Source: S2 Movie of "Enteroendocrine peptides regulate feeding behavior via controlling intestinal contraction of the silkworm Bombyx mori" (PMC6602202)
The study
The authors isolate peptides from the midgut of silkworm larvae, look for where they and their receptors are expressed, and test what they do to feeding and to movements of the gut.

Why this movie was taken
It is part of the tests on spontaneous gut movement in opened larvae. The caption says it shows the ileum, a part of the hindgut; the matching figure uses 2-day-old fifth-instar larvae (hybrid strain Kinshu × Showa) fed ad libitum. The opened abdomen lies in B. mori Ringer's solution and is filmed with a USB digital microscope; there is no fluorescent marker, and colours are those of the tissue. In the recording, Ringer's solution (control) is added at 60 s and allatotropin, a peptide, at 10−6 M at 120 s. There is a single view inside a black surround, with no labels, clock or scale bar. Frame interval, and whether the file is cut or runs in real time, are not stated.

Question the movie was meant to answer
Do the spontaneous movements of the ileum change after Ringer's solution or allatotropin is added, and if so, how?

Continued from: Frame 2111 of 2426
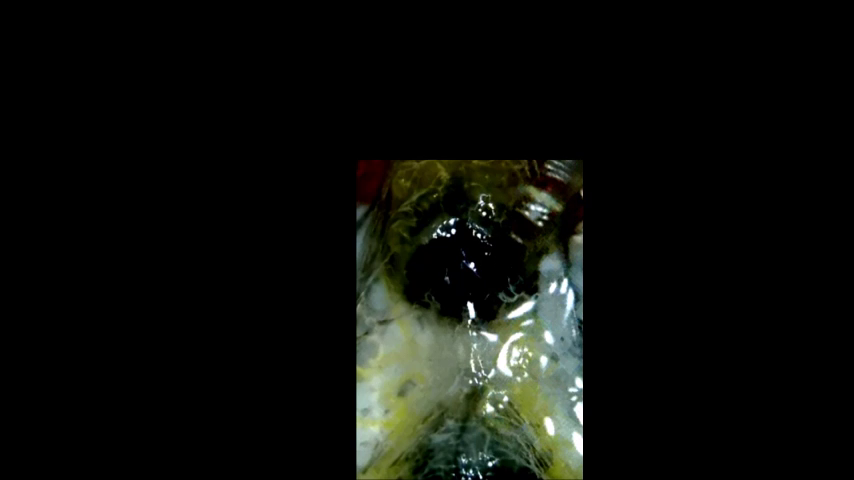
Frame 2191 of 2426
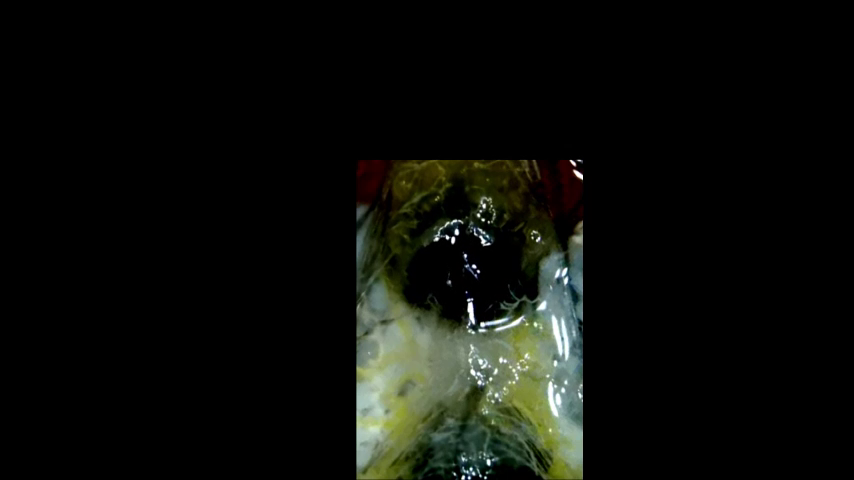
The ileum beats twice after the fluid pulse clears: one nearly full contraction and then a weaker, early one. The first comes about 90 frames after the last beat before the fluid, close to the usual spacing. It carries the dark sac's pale spot and the tracheae on both flanks toward the waist, draws the colon slightly toward the sac and squeezes the throat at the waist. The muscle then relaxes only in part. About 40 frames later, near frame 2181, the tracheae of the yellowish flank move forward again, with a small shift of the pale spot, while those on the opposite flank keep relaxing. Contraction therefore probably started on the yellowish flank but did not spread, as in some weak beats before the control period settled.

The pale spot has not returned to its earlier resting place by the end, so the funnel stays slightly shortened, through raised tone, an early beat before full relaxation, or tissue shifted by the liquid.

A blurred, shiny shape at the edge of the body, perhaps the delivery tip, is gone after the pulse, which supports an addition. If that was allatotropin, the first beat shows that the muscle could still contract fully about 2 s after its arrival. No residue visibly crosses the waist.

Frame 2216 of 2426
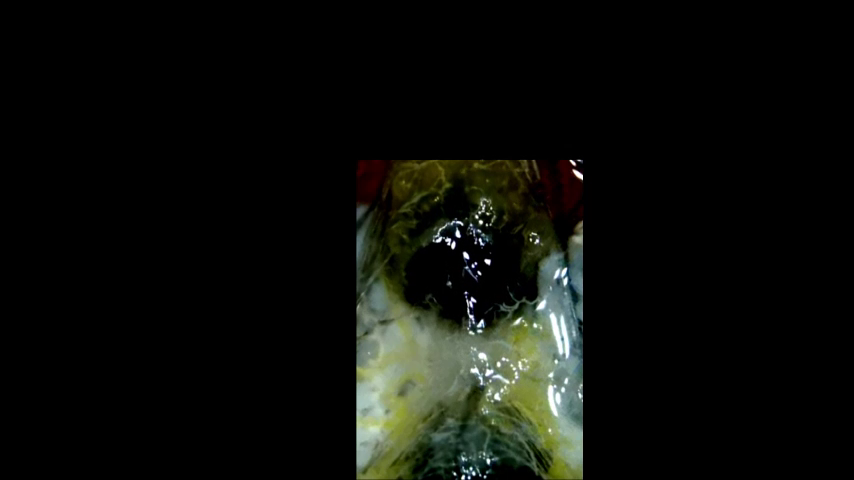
The ileum relaxes a little further, pauses, then begins another weak contraction. The dark sac's pale spot slips slightly back from the waist over the first 10 frames and then moves forward again by less than a third of a full control stroke. The tracheae of the yellowish flank move forward with it, while those on the opposite flank and the colon hardly move. That pattern fits contraction limited to the yellowish flank rather than a beat of the whole funnel, as about 40 frames earlier.

The surface changes too. The smooth band along the sac–funnel junction shrinks before the pale spot advances, and the crease splits at the sac's edge only at the end, as at the onset of an earlier beat. The wall may be bending before it shortens measurably, but redistribution of the added fluid could also reshape these reflections.

Full beats came about every 80 frames before the fluid, so one is about due here and only a partial one starts. If the addition was allatotropin, failure of contraction to spread is one possible early effect, though weak beats also occurred earlier without it. No residue visibly crosses the waist.

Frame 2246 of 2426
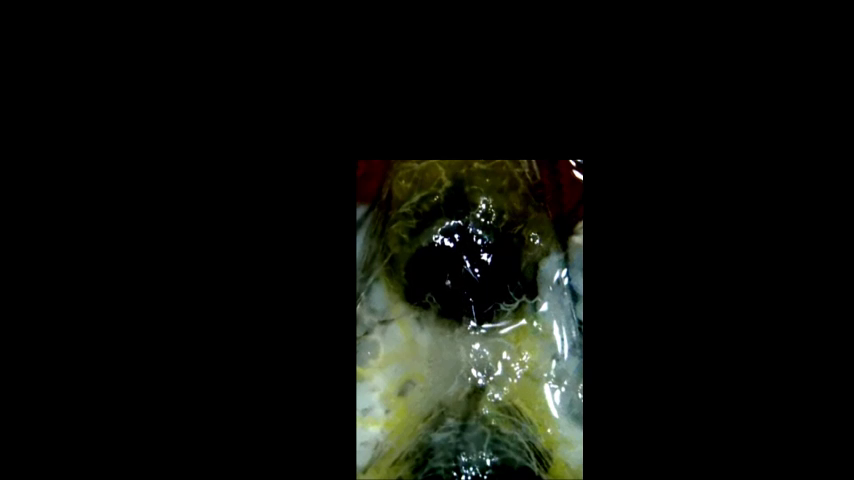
The ileum finishes its weak beat and comes to a standstill without regaining its earlier resting length. For about the first 10 frames the dark sac's pale spot stays forward, then slips back slightly and stops. The tracheae on the side opposite the yellowish flank, the waist and the colon hardly move throughout, so this contraction stayed on one side. The smooth contour along the sac–funnel junction partly re-forms as the wall eases.

The resting position is different from before the fluid pulse. The pale spot now lies nearer the waist by about half of a full stroke, and the colon lies slightly nearer the sac. The tracheae of the yellowish flank remain well forward, and those opposite are only a little forward. The funnel therefore seems held partly shortened, mostly on one side. Raised muscle tone would do this, but added fluid may also have shifted or lifted the tissue on the side where it arrived.

Small one-sided beats and incomplete relaxation now replace the full beats of the control period. If the addition was allatotropin, this could be weakening of the rhythm, but too few beats have passed to be sure. No residue visibly crosses the waist.

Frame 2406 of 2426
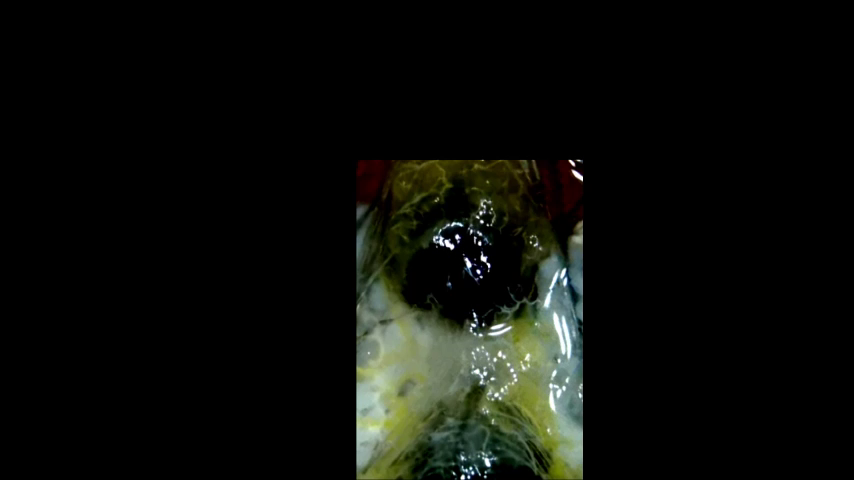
The ileum stays still for about 50 frames, then makes one full, strong beat and recovers only in part. Until about frame 2296 the dark sac, its tracheae and the colon hardly move, a quiet spell of over 2 s since the last weak beat. From about frame 2300 the pale spot moves toward the waist, followed by the tracheae on the side opposite the yellowish flank. Around frames 2321–2326 the pale spot lies as near the waist as at any earlier peak. The colon is drawn toward the sac, and the throat at the waist is squeezed as in earlier full beats. The muscle, and conduction to both sides, can therefore still produce a whole contraction.

This beat comes about 180 frames, or 6 s, after the previous full one; full beats came about every 80 frames before the second fluid pulse. Recovery is uneven. The opposite tracheae return nearly to rest within about 40 frames, but the pale spot keeps roughly two thirds of its forward shift and only creeps back, and no new beat starts by the end. The wall on the yellowish flank therefore seems to stay partly shortened, or tissue there has been moved by the fluid.

If allatotropin was added, sparse beats with lasting partial shortening are one possible response; stretch, added fluid or a tiring preparation could also contribute. No residue visibly crosses the waist.

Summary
In feeding larvae, hindgut visceral muscle works on residue and moves it toward the rectum. Here the probable ileum beat spontaneously. Each full beat drew the dark sac's edge toward the waist by about 5% of the sac's width and drew the colon slightly the other way, so the funnel between them shortened by about a tenth. Near the peak, the throat at the waist was briefly squeezed. No residue visibly crossed it.

Liquid arrived at about frames 211–236 and 2076–2116. If these are the additions at 60 and 120 s, the file runs at about 31 frames per second with its opening cut: about 7 s before Ringer's, 60 s of control and 11 s after allatotropin. A companion recording from the study shows the same layout.

Until about frame 766 the yellowish flank contracted every 53–60 frames (1.7–1.9 s). Some beats stayed on that flank, and after the first addition only every second one spread across the gut. Then almost every beat was full on both sides, about every 80 frames (2.6 s), until the second addition. After it came full beats near frames 2141 and 2321, two weak one-sided beats near 2181 and 2221, and almost no movement between about 2235 and 2296.

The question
The movie answers partly. Ringer's did not stop or weaken the movements: a full beat followed within about a second, and strokes kept their size to the end of the control. The alternation of full and weak beats after Ringer's was already hinted at by a weak beat just before it. After the second addition, full beats came 180 frames (about 6 s) apart, longer than any earlier gap. The sac's total movement fell by about 40% over the last 10 s, and by about three quarters between frames 2191 and 2296. If that addition was allatotropin, it reduced the rhythmic movement within about 3–4 s, but did not abolish it, since the beat near 2321 was full. Elsewhere allatotropin often stimulates visceral muscle [PMC4357254], so an inhibitory response would depend on species, gut region or state. Timing is inferred, only about 11 s follow, and one preparation cannot exclude disturbance by the second addition.

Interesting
1. Early beats alternated between full and one-sided, then became uniformly full when the interval lengthened from 53 to 80 frames. A pacemaker on the yellowish flank may have fired faster than the opposite muscle could follow. I am fairly sure of the pattern, not the cause. Paired electrodes on the two flanks, with pacing or cooling to set the interval, would test whether conduction fails above a certain rate.

2. After the second addition the muscle did not return to its earlier resting place. The sac stayed nearer the waist by about half a stroke and the colon lay slightly nearer the sac, mostly as if one side were held shortened. Allatotropin might weaken beating or its spread while leaving or raising tone, or fluid may have shifted tissue. My confidence is low. Tension recording, washout, a dose series and a second Ringer's addition would separate these; tetrodotoxin, if it blocks the nerves here, and receptor knockdown would test for nerve and receptor involvement.

3. In full beats the yellowish flank moved first and the opposite flank about a quarter of a second later. The sac moved most at its edge beside the funnel and the colon moved toward it, so the ileum probably pulls on both. My confidence is moderate for the pull. Whether the beat starts in the funnel itself is unresolved, because surface change there and movement of the flank begin within the same few frames. Calcium imaging, before and after cutting between ileum and sac, would show where beats start.

